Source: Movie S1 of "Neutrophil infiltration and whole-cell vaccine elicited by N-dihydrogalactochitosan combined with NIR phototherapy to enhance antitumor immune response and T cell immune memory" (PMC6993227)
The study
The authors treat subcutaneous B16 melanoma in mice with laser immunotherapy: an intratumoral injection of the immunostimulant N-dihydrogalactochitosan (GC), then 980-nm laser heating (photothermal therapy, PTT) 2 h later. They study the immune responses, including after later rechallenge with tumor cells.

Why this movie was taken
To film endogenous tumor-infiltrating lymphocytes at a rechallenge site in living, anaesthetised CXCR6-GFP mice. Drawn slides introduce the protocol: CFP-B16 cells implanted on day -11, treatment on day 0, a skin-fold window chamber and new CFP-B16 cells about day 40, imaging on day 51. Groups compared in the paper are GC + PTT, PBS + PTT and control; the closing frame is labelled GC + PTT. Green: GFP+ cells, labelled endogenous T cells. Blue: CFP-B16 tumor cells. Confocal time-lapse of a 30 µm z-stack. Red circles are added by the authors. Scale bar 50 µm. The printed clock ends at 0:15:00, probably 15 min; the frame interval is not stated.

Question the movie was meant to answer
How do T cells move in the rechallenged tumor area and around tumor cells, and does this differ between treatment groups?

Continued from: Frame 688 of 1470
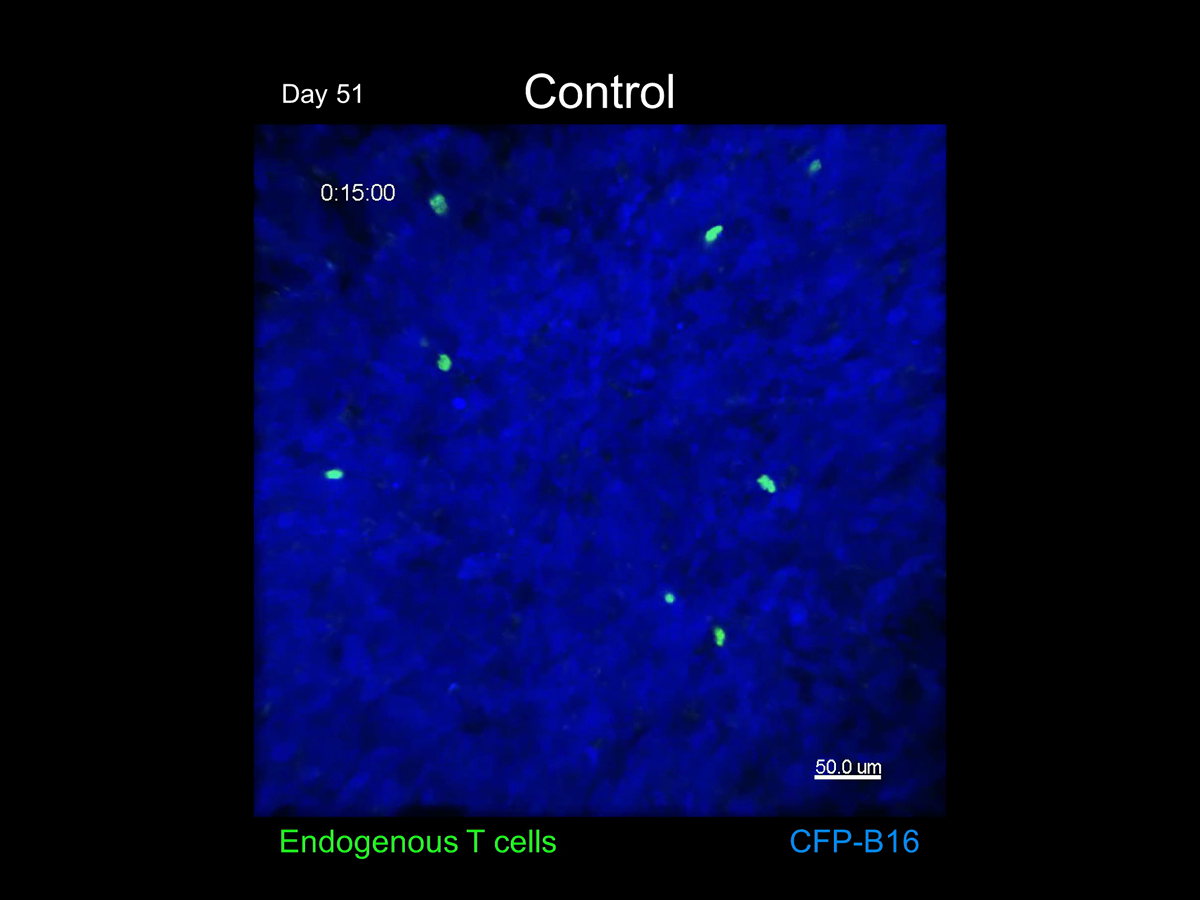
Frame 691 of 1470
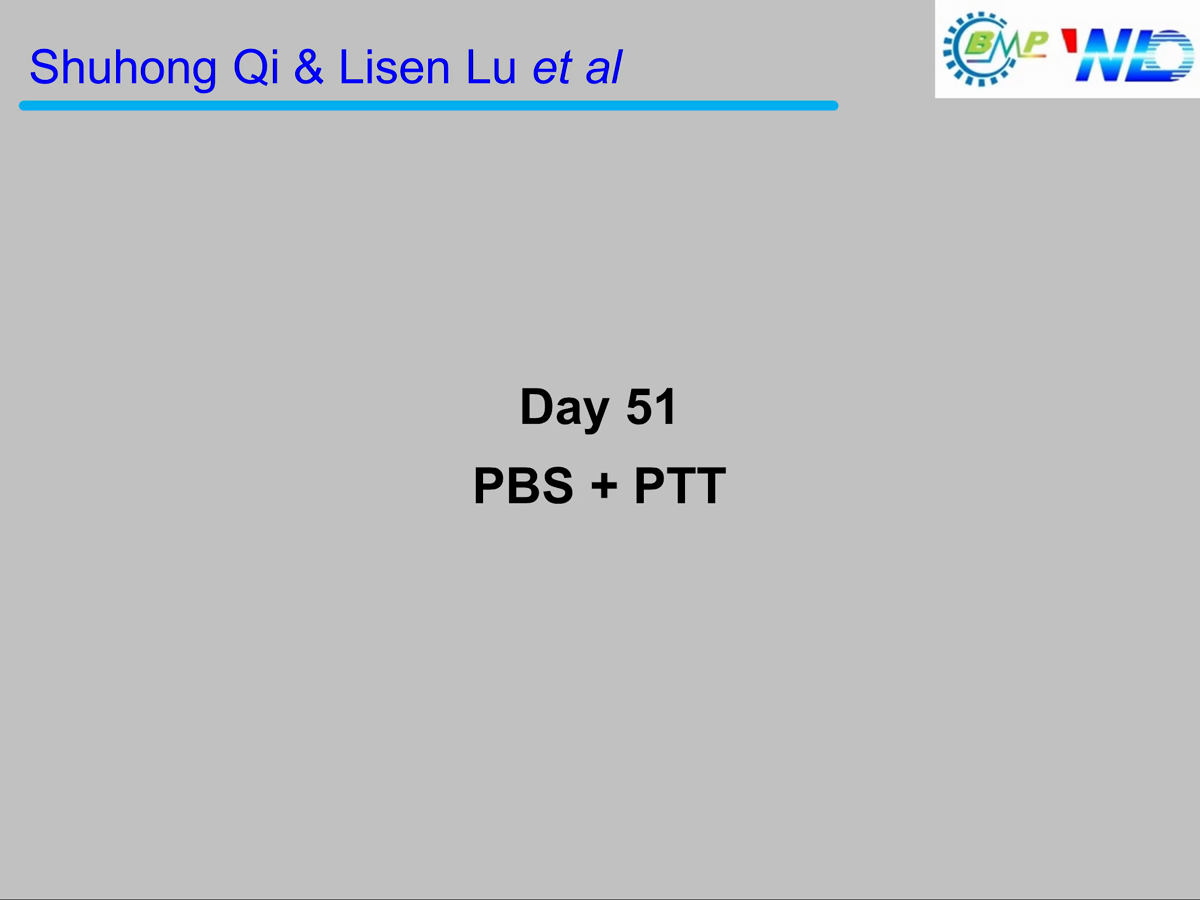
The movie now turns to a mouse whose first tumor was heated without GC, introduced only by a title, so none of its cells has been seen yet.

Heat alone can immunise to some extent: in other studies, dying heated tumor cells release antigen, heat-shock proteins and ATP, which can mature dendritic cells. Without an added immunostimulant that maturation is often weak, and T cells primed this way may be few or form poor memory. The new CFP-B16 cells were implanted about 40 days after the laser and, if placed away from the treated tumor, lie in unheated tissue. Any heat effect on T cells here would then probably be systemic, carried by primed lymphocytes.

If GFP+ cells crawl here under the same imaging conditions, cooling or anaesthesia becomes a less likely cause of the stillness in the control. One caution is survivorship: mice alive this long after heat alone may be its better responders.

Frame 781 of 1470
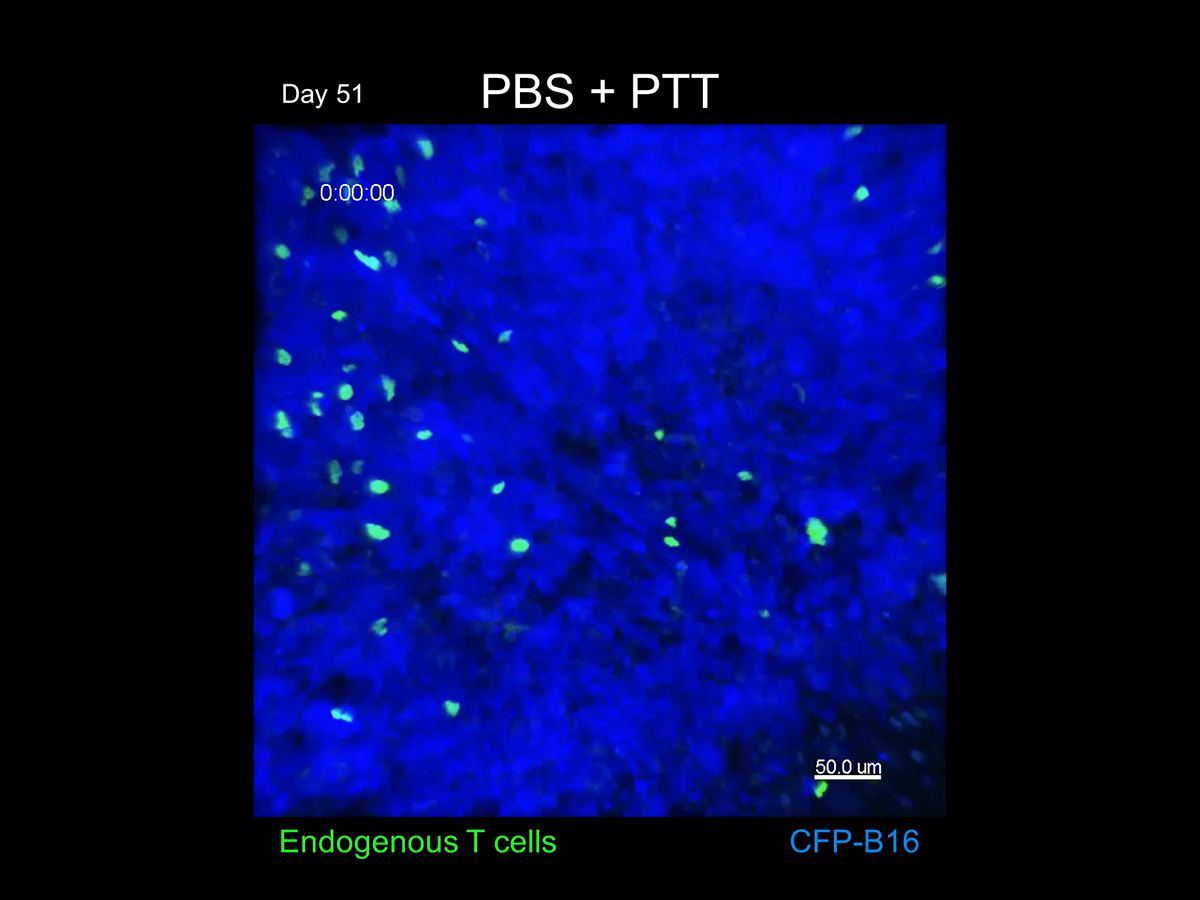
In the mouse whose first tumor was heated without GC, the rechallenge tumor holds many more lymphocytes than the control: roughly 40 GFP+ cells against eight in a field of similar size. This fits heat alone having primed some recirculating T cells, although one field per mouse cannot exclude local variation, and the NK or NKT cells that this reporter also marks could contribute.

The infiltrate is uneven. More than half the GFP+ cells gather along one flank of the field while the rest lie scattered, which could reflect entry from a nearby vessel, a local chemokine source or local division; no vessel is labelled to decide. One GFP+ body nearly 20 µm across is probably two or more touching cells.

CFP-B16 cells still fill most of the field, so more lymphocytes has not meant clearance here. The CFP-poor patches could be stroma, vessels or dead tumor. The clock is at 0:00:00, so whether these cells crawl is still open.

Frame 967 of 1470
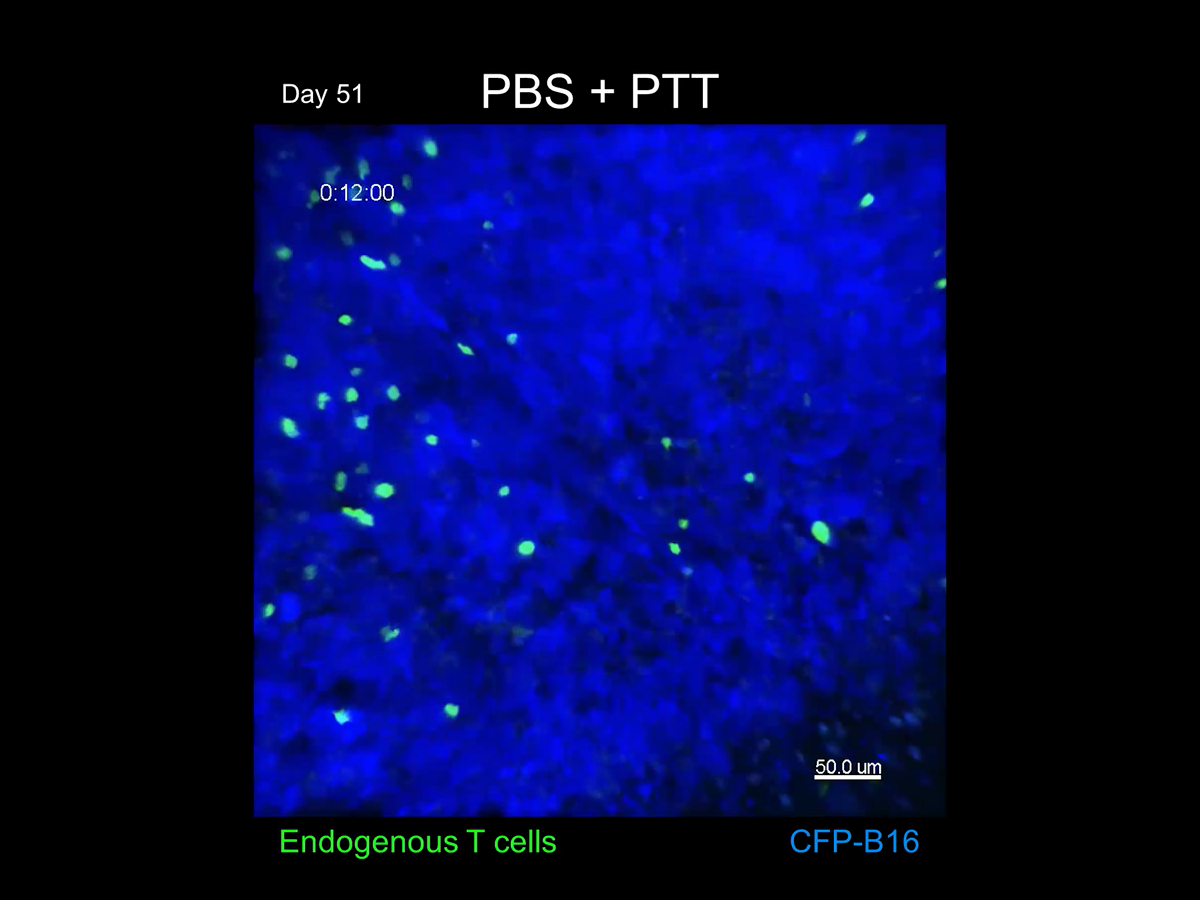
The T cells in this heat-only mouse are mostly holding their places, but at least one is crawling. Over 12 minutes most GFP+ cells move only with a shared tissue drift of about 5 µm. One compact cell on the crowded flank stretches out to roughly 20 µm and, after allowing for drift, advances some 25 µm between CFP-B16 cells. That averages about 2 µm per minute, slow for an activated T cell, as expected if it squeezes through dense tumor. Another GFP+ cell appears near that flank's edge by about 10 minutes, probably crawling in or rising into the imaged depth.

Anaesthesia and cooling therefore do not abolish crawling here, which weakens them as an explanation for the control's stillness without excluding them in that animal. Antigen contact, confinement or dysfunction could each hold the stationary majority.

The large GFP+ body, which I called probably touching cells, smooths into one oval, so a single enlarged cell is also plausible. GFP+ bodies fading near the CFP-poor corner probably reflect a depth shift, not death. The tumor shows no clear loss.

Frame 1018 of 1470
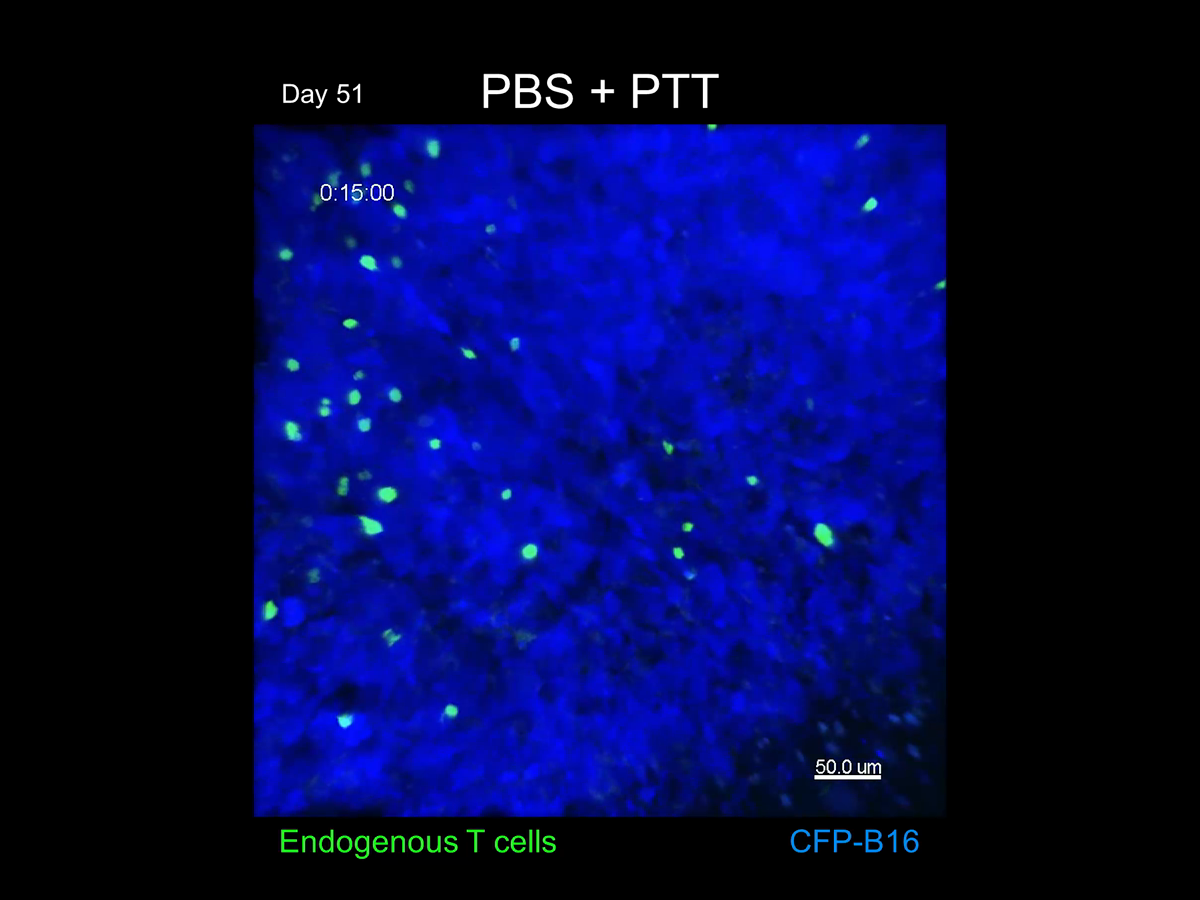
Cell motility in the heat-only mouse remains confined to a minority, and its one clear crawler now backs away. The narrow leading process that this cell had pushed into a CFP-poor gap withdraws, and the body gathers into a blunt wedge beside a rounded neighbour that holds its place. Beyond a shared tissue drift of about 3–4 µm, its centre slides about 8 µm back toward its starting point in three minutes. Losing an extended front and contracting toward the rear is how an amoeboid cell abandons one path, perhaps because the gap led nowhere or its cue faded. A second stretched cell thins at one end and draws it into a compact body at the other, shifting only about 5 µm.

Such active reshaping was absent in the control, so some lymphocytes here keep working actomyosin. Most GFP+ cells still move only with the tissue. Because mobile and stationary cells share one tumor, local contacts, packing or cell state probably explain the difference better than temperature. A brightening GFP+ body at the flank's edge is probably moving into the imaged volume. CFP-B16 cells show no clear loss, so this search has no visible outcome within 15 minutes.

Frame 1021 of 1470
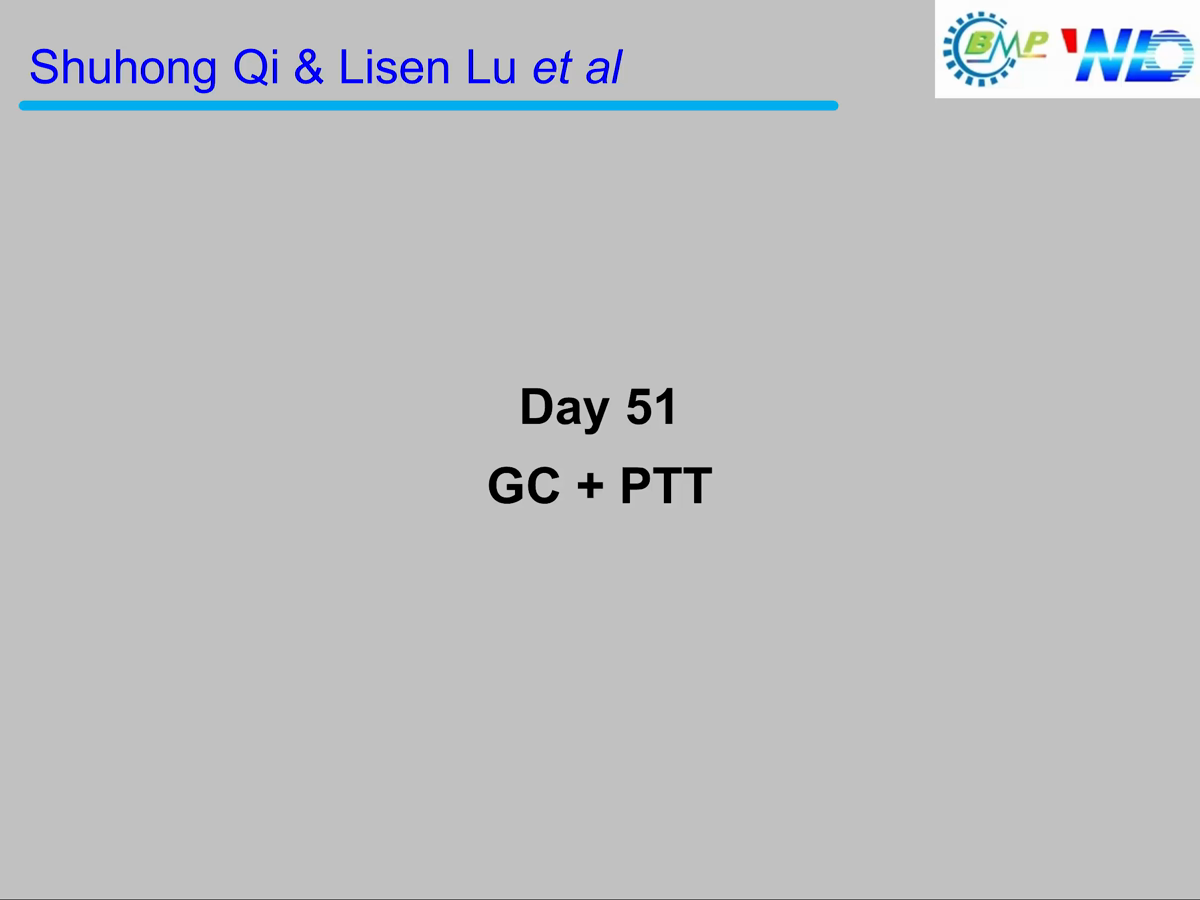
The movie now turns to the mouse whose first tumor received both GC and heat, but only a title names it, so its T cells and tumor are still unseen.

GC was given to the first tumor about 51 days earlier, so any effect here is probably carried by the immune cells it helped to prime rather than by GC acting on T cells now. In other studies chitosan-based stimulants mature dendritic cells, partly through type I interferon, which favours cross-priming of CD8 T cells and could leave more, or better, memory cells than heat alone.

Against the heat-only mouse, the useful signs would be a larger share of GFP+ cells crawling, or cells that reach a CFP-B16 cell, slow and keep probing it. Faster movement alone would be ambiguous: if the tumor is sparser, T cells may simply have more room to move.

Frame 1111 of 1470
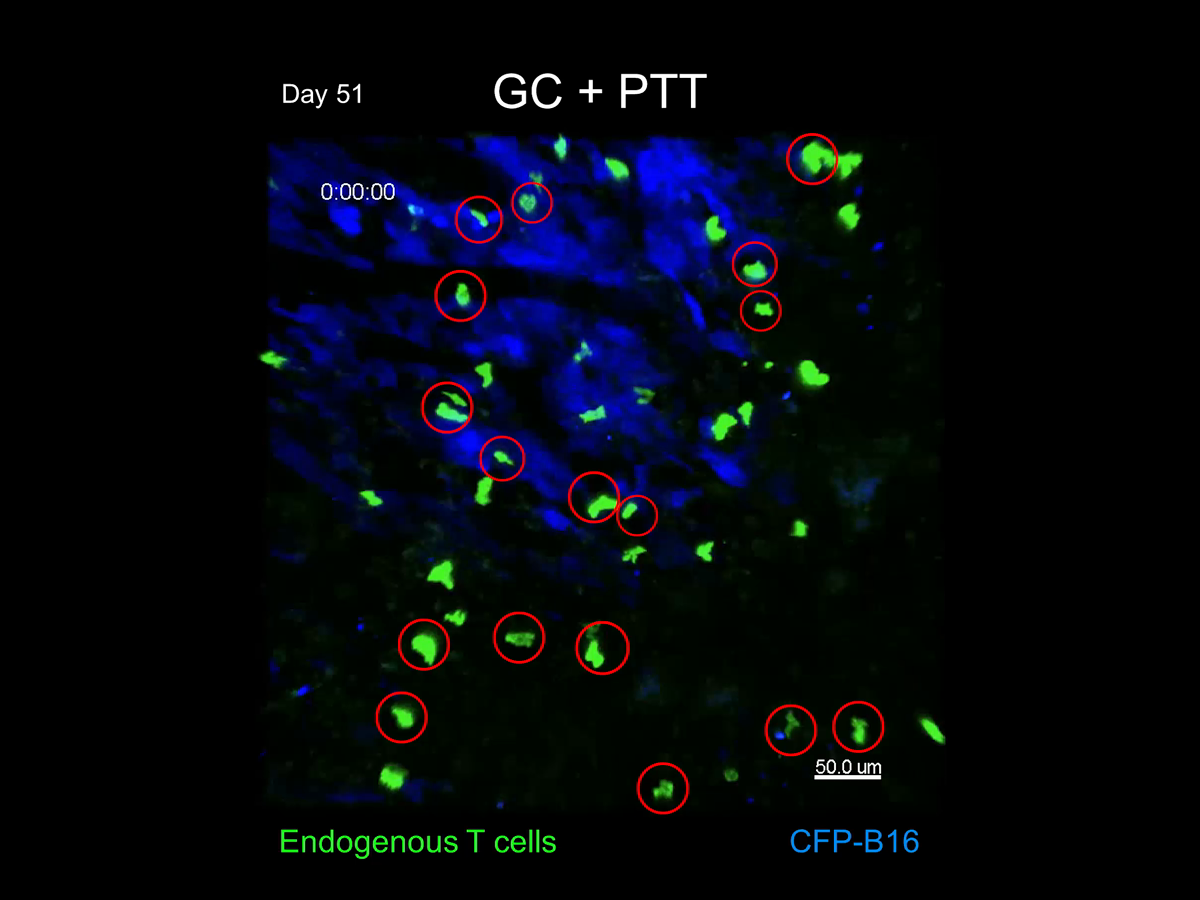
The mouse treated with GC and heat has a rechallenge tumor that is patchier than in the other two mice, and lymphocytes occupy both the tumor and the tissue beside it. CFP-B16 cells cover less than half the field, in broken strands. The roughly 40 GFP+ cells about match the heat-only mouse, so GC has not visibly added lymphocytes here; what differs is how much tumor surrounds each one. Prior killing by recalled T cells could have thinned it, and small CFP+ specks beyond the edge could be tumor debris. Poor engraftment, or a field placed at the tumor margin, would look similar.

Many GFP+ cells are lobed or elongated, as crawling lymphocytes can be, but the still control cells showed that shape is weak evidence, and the clock reads 0:00:00. Roughly half lie away from dense CFP, where looser packing could itself permit faster crawling. The authors circle only some of the GFP+ cells without saying why, so uncircled ones must count too.

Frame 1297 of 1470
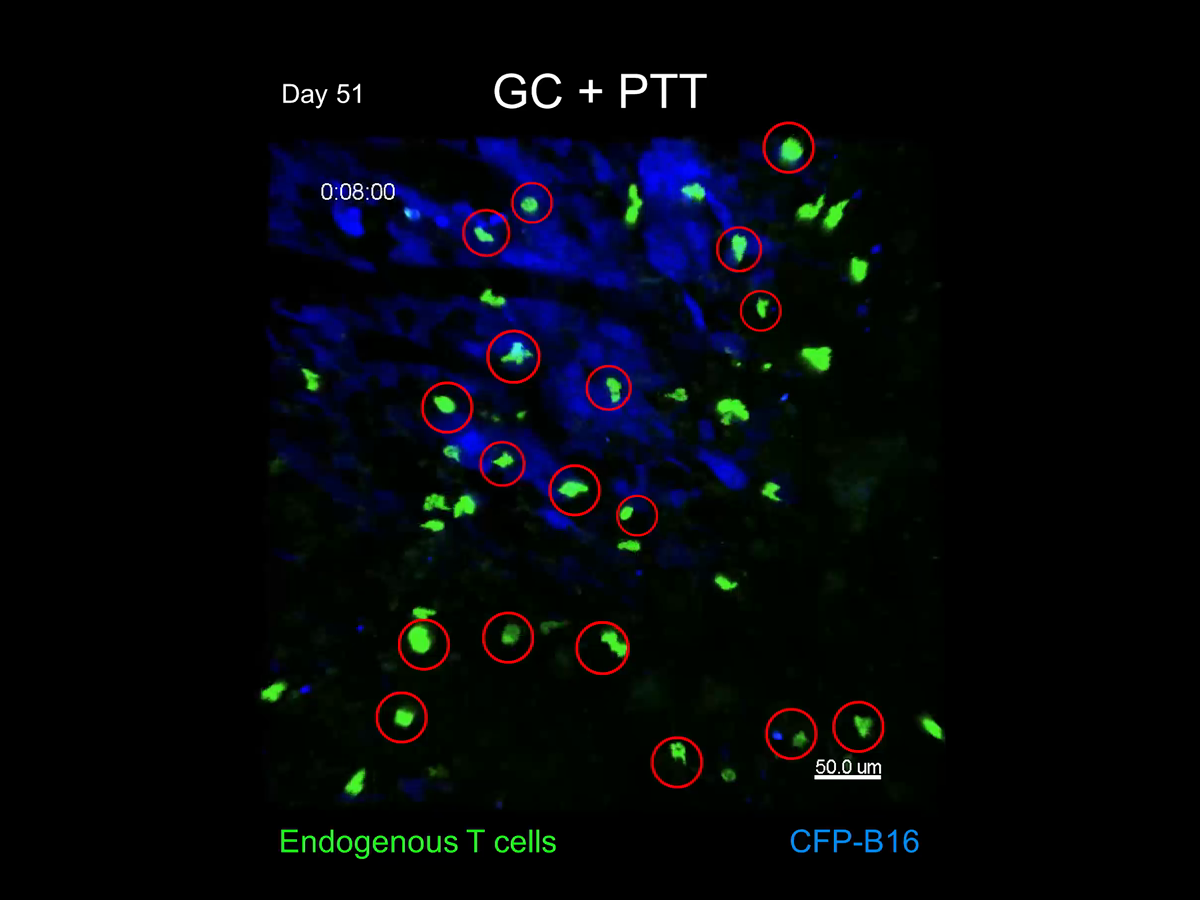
Roughly half the T cells in the mouse treated with GC and heat are travelling, whereas one clearly crawled in the heat-only mouse and none in the control: over 8 minutes, 16 of 35 followed GFP+ cells end more than 20 µm from where they began. The fastest two approach from opposite sides, pass side by side over dense CFP-B16 and continue, each covering about 60 µm, or 7–8 µm per minute. Dense tumor therefore does not by itself prevent fast crawling, though in a 30 µm stack they could be just above or below it. Two more cover over 50 µm and gather at a tumor edge.

Another two crawl toward each other through the tumor, meet by about 6 minutes and then overlap. The circled cells mostly stay within about 10–20 µm while changing shape, and new circles inside the tumor appear where two GFP+ cells come together. Antigen on B16 cells slows T cells to about 2 µm per minute in liver (PMC7681101), so recognition could hold them, but several confined cells lie away from dense CFP, where unlabelled antigen-presenting cells or matrix could act. CFP dims by about a fifth across the field, probably by bleaching or a focus shift, with no tumor cell clearly lost.

